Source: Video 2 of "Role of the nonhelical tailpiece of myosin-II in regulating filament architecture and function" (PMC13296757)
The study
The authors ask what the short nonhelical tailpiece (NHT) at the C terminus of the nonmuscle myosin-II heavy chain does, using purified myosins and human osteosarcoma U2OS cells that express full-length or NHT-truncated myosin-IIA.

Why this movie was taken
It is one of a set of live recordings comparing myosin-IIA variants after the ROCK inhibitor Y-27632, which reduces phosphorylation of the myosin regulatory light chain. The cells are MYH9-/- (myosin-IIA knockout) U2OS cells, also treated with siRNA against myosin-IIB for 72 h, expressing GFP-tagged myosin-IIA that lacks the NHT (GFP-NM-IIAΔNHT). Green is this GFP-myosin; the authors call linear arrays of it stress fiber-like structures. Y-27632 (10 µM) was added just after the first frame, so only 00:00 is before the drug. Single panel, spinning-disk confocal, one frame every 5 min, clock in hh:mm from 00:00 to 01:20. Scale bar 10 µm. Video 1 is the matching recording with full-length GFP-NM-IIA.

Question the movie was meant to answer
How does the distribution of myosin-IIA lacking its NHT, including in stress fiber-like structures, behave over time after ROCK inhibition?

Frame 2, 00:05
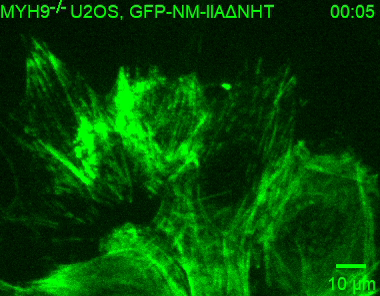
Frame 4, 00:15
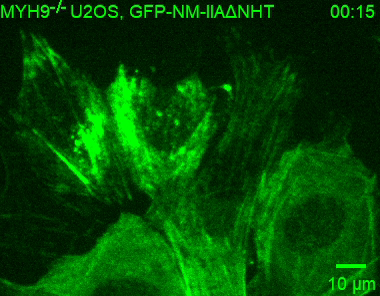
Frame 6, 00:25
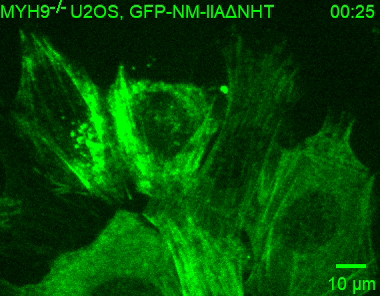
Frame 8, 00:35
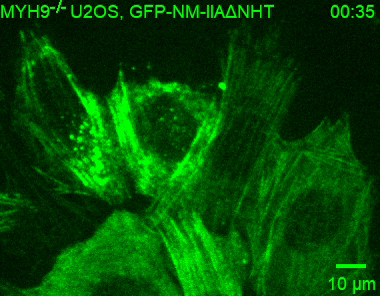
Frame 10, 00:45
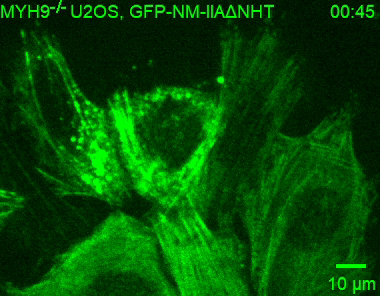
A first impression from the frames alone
The truncated-myosin response is biphasic: haze and partial array loss first, then array recovery with the drug presumably still present. Frames show cytoplasmic haze filling in around a sharply dark nucleus by 00:10 to 00:15, then resolved arrays returning from about 00:25 to 00:35 and lasting to the end. ROCK inhibition lowers light-chain phosphorylation (established), so sustained loss would be the simple expectation. Inference: a pool without the tailpiece may leave arrays on the first drop in phosphorylation and then rebind or repolymerize at low phosphorylation, which is different from never disassembling. A single end-point image would miss this and read it as resistance.

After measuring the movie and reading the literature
Myosin bundles fade, then reform elsewhere under drug
After a drug that lowers myosin activation, one large cell's truncated-myosin cables partly melt into haze and new cables appear at other places half an hour later, but only some of the scored cells do this, cells with normal myosin do it about as often, and the paper already states that new cables form.

ROCK inhibition lowers light-chain phosphorylation and is expected to dissolve myosin arrays (established). The reader proposed that truncated myosin leaves the arrays and then returns, and that this is a property of the truncation.

Two things count against the wider claim. The deciding tests cannot be run here: z-stacks, photoconversion and late phosphorylation. And the control test came out against specificity. Comparing 45-60 with 15-25 min, line signal rises in 3 of 6 scored cells or regions with truncated myosin and in 2 of 5 with full-length myosin. These are small, hand-picked sets from four movies, so no difference in frequency or timing is claimed.

In one cell, the large neighbour, the sequence is plain. Line signal in front of its nucleus falls from about 24 to 14 by 15 min, near the level of a hazy cell, and reaches 26 by 55 min while brightness stays within 58-70. The rise survives moving the box and changing the threshold: 1.56-fold, range 1.40-1.81. Haze beside the nucleus triples by 15 min, though part of the first step is a brightness jump found in all four movies. The loss is partial: left bundles persist throughout, and the later lines lie at new places in an advanced front. So 'recovery' means mostly new arrays, not the old ones returning.

Support elsewhere is thin. The dim cell offered as backing reorganises by eye but does not rebound (0.96-fold). Video 4 has one cell with a modest rise, 1.18-fold, marginal after brightness correction, and one without. Full-length cells in Video 3 rise 1.13- and 1.34-fold, and a dim one in Video 1 gains lines at 75-80 min.

The best reading is uneven breakdown followed by new assembly as the relaxed cell spreads. That the hazy molecules rebind is untested, and haze barely drains. Low phosphorylation during the rebound is untested too: the paper stained at 30 min only, when about 80% of cells lacked detectable signal and most truncated-myosin cells among them kept fibres. Another study found a slight drop on blots at 30 min and partial return only after hours. Flattening or focus may contribute.

The source paper already says the time-lapse shows rapid disassembly and also de novo assembly at distinct locations, citing Videos 1 and 2 and therefore full-length myosin as well. Its figures show 0, 30 and 80 min, and its panel omits this cell. What is left is the timing in one cell: a lead for finer scoring, not a finding.

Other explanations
1. Focus or flattening as the main cause (about 20%; may contribute). For: one channel, no z-stack found, edge moves and nucleus turns sharp by 10-15 min. Against: left bundles stay sharp while the cap is blank; some cap lines occupy area outside the cell at 0 min. Untested with z-stacks.
2. Partial return or incomplete loss of phosphorylation (about 30%, can coexist). For: nothing measured after 30 min; about 20% of cells still stain at 30 min; PMC12386929 reports only a slight drop on blots at 30 min, a low at 180 and partial rise at 360. Against: that rise is hours later; Fig. 8 D and S3 show arrays in stain-negative cells at 30 min.
3. Arrays only moved, never disassembled (about 10% for the cap). For: left bundles persist. Against: cap lines fall to near the hazy floor.
4. Display or brightness change (under 5%). Steady background after 5 min.
5. Two-phase course caused by the truncation (about 5%). Against: 2 of 5 full-length cells also rise in the same window and one later.

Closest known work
Nearest: PMC13296757 (opened, source): same movie, states loss plus de novo assembly at distinct locations under Y-27632, for full-length and truncated myosin. Left as new: only the per-cell timing (trough at 15-20 min, rebuilt by 50 min) in one cell.
PMC7415145 (opened in passages): Y-27632 quickly disrupts stress fibres, peripheral less than central, and makes myosin more mobile. Differs: HeLa, 0.5-2 uM, no rebound in passages read.
PMC12386929 (opened in passages): U2OS and 3T3, 10 uM Y-27632; phosphorylation slightly down at 30 min, lowest at 180, partly up at 360; adhesions shrink. Differs: hours, adhesions, no truncation.
PMC3257205 (opened in passages): T18A/S19A light chain gives fewer stress fibres but unchanged resting assembled myosin in HeLa. Differs: steady state.
PMC4559901, PMC13031461: search hits only, not opened.

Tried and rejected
Against the reading: no rebound in the main dim cell, main bundle or Video 4 hazy cell; whole-field contrast does not recover; haze falls little; Video 4 rise is marginal after brightness correction; the main lower hazy cell's rise is transient. Full-length cells rise in Video 3. In Video 1 lower left the brightness-corrected ratio rises (1.24) while the raw one does not (1.04), because the mean falls. In Video 1's dim cell the brightness-corrected late score does not rise (0.41-0.57), raw does, and lines are seen by eye at 75-80 min; a neighbour may overlap. Video 3 tail narrows as it retracts; restricting to cell interior did not remove its rise. Fixed boxes replaced by following boxes. Boxes were hand-placed and cells chosen by eye, not all cells scored; the two bright cells in the main movie and the bright cells of Video 4 were not scored. A check returned no output and was rerun as a check.

